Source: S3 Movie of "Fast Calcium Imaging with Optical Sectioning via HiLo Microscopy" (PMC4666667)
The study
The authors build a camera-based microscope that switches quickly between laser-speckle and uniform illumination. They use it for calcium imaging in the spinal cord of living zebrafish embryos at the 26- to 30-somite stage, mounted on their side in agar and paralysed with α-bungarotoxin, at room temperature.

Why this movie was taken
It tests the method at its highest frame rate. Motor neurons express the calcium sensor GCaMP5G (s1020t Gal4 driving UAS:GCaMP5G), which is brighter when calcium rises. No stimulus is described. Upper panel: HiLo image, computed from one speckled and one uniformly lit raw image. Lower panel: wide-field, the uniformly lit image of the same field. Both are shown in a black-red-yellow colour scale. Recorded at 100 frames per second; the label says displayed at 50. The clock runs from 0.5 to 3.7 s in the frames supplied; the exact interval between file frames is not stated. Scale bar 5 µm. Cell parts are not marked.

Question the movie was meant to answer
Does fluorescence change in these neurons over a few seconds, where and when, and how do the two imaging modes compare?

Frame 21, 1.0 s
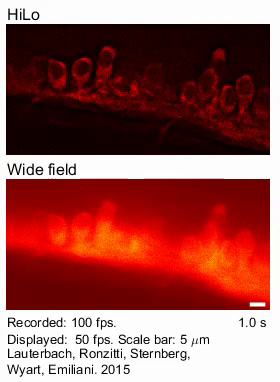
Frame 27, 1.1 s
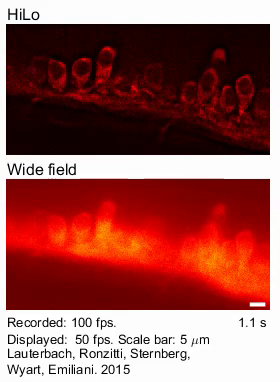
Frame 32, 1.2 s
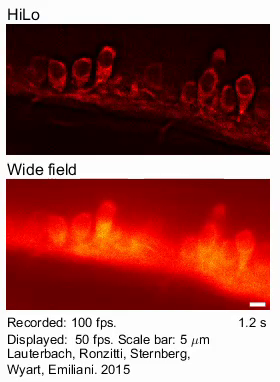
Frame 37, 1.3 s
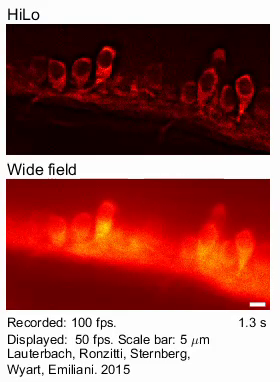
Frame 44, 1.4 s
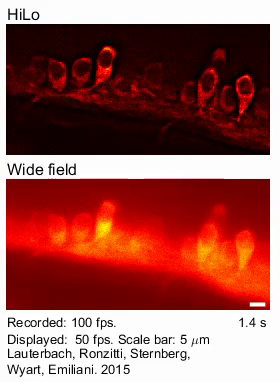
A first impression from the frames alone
A neurite that is nearly invisible at rest lights up, levels off and fades before the somata peak. Frames: the process is barely separable at the start, is a clear line by about frames 23 to 32, is strongest near frames 36 to 41, and is almost gone by frame 77, while the three active somata keep rising to about frame 59 to 63. Established: a thin branch has much membrane per volume and both fills and clears calcium quickly. Inference: the process follows calcium entry more closely than the soma, so the depolarisation may have weakened while somatic signal was still climbing, and somatic peak time would then misplace the network event by a few tenths of a second. Active entry ending earlier in the neurite than in the soma is an alternative.

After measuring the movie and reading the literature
Thin nerve branch brightens and fades before cell bodies
In an embryonic zebrafish spinal cord, a thin nerve branch brightens with calcium, levels off and begins to fade about half a second before three nearby cell bodies peak, as the source paper already plots for this very branch.

The causal part of the reading needs voltage, which was not recorded, and its testable half, that the soma is a low-pass copy of the process, came out against it. The observation itself is sound.

The thin process between the two motor-neuron clusters is nearly invisible at rest, 2 display units above its flanks, and stands about 58 above them at peak. It starts near frame 17, peaks at about frame 35, holds 90% to about frame 45-48 and is at half by frame 66. Three of three active cell bodies climb nearly in a straight line, peak at frames 62-70 and fall to half only near frame 127. The neurite peak leads by about half a second. The field does not move, and the wide-field panel shows the same process rising by 19 units and fading, against at most 6 in 75 displaced control masks. The rise begins slightly before frame 21, and the process still holds two thirds of its peak when the somata peak.

How general is it? All 12 neurite and initial-segment regions measured peak before the somata, but only 8 of 12 are clearly fading by then; of the three somata's own initial segments, all peak first and one is fading. In S2, with one active soma, 7 of 7 responsive neurite clusters peak before it.

Why? Thin processes should follow calcium entry and clear quickly, while somata integrate and clear slowly; this remains the likeliest cause of the ordering, though no geometry or buffering was measured. But with the leak set by each soma's decay, the process trace predicts the soma less well (R2 0.905-0.965) than a constant entry lasting to frame 61-65 (0.993-0.996). Entry into the somata thus appears to last almost until their peak, while the process had begun to fade at frame 45-48. The idea that depolarisation weakened while somata were still climbing is therefore not supported for the somata. The reader's alternative, entry weakening earlier in this process, or a different parent cell, stays open; slow diffusion in the soma could mimic it.

The source paper already shows the result. Fig 5A, mirrored, labels this process 'Axon', and Fig 5B and 5C plot its early rise, plateau and faster fall twice. The text reports the earlier and faster rise without discussing the early fall. Faster signals in thin processes are also known elsewhere (PMC9795003, PMC6664352). The finding is real, repeatable and ordinary.

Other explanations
1. Calcium entry in this process really weakens earlier than in the somata (reader's alternative), or the process belongs to another cell with a shorter burst: about 45% as an additional contributor. For: fade starts at f45-48 while modelled somatic entry continues to f57-65; influx inferred from the somata fits the process only with R2 0.84-0.89 and is too low early on. Other regions vary (8 of 12 fading). Against: slow diffusion in the soma or sensor nonlinearity would also make modelled somatic entry look late. Parent cell not identified.
2. GCaMP saturation making the plateau: about 15%; not testable from display units, and it would not make the fade earlier.
3. Slow diffusion within the soma: plausible (about 30% as a contributor), not separable here.
4. Motion or focus: under 3%.
5. HiLo or colour-scale effect: under 3%; wide-field shows the same process rising and fading, above all 75 displaced masks. Some out-of-focus contamination is present, since the quiet soma and wide-field ring rise slightly.

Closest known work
PMC4666667 (source, opened): same process, event and ordering plotted. Left over: the model comparison suggesting that somatic entry outlasts the process plateau.
PMC9795003 (opened): cultured hippocampal neurons; calcium rises first in dendrites, then submembrane, central and nuclear zones, explained partly by short distances in thin dendrites. Differs in cell, dye and evoked stimulus.
PMC6664352 (opened): review; faster decay in proximal dendrite than in the larger soma, and fluorescence as a convolution that outlasts spikes. Differs in system and in single-spike scale.
PMC4392694 (opened): mouse motoneuron dendritic calcium varies with diameter, distance and branch; area rather than timing.
PMC2262942 (opened): GCaMP2 kinetics only.

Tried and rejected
Drift or focus; local halo (flanks flat in HiLo); HiLo-only effect (wide-field agrees, offset rechecked); repeated frames; clipping. Soma as a strict low-pass of the process: rejected, a square pulse fits better in 3 of 3 somata. Distinct onset delay: not found (f17 and f18; the small distal spot IS3b even later at f22). Fading before somatic peak as a rule for all neurites: rejected, 8 of 12 regions. Weak 'blob' trace (peak 7.9) not interpretable (peak CI f32-78). Seven searches did not return the zebrafish coiling calcium papers the source cites.

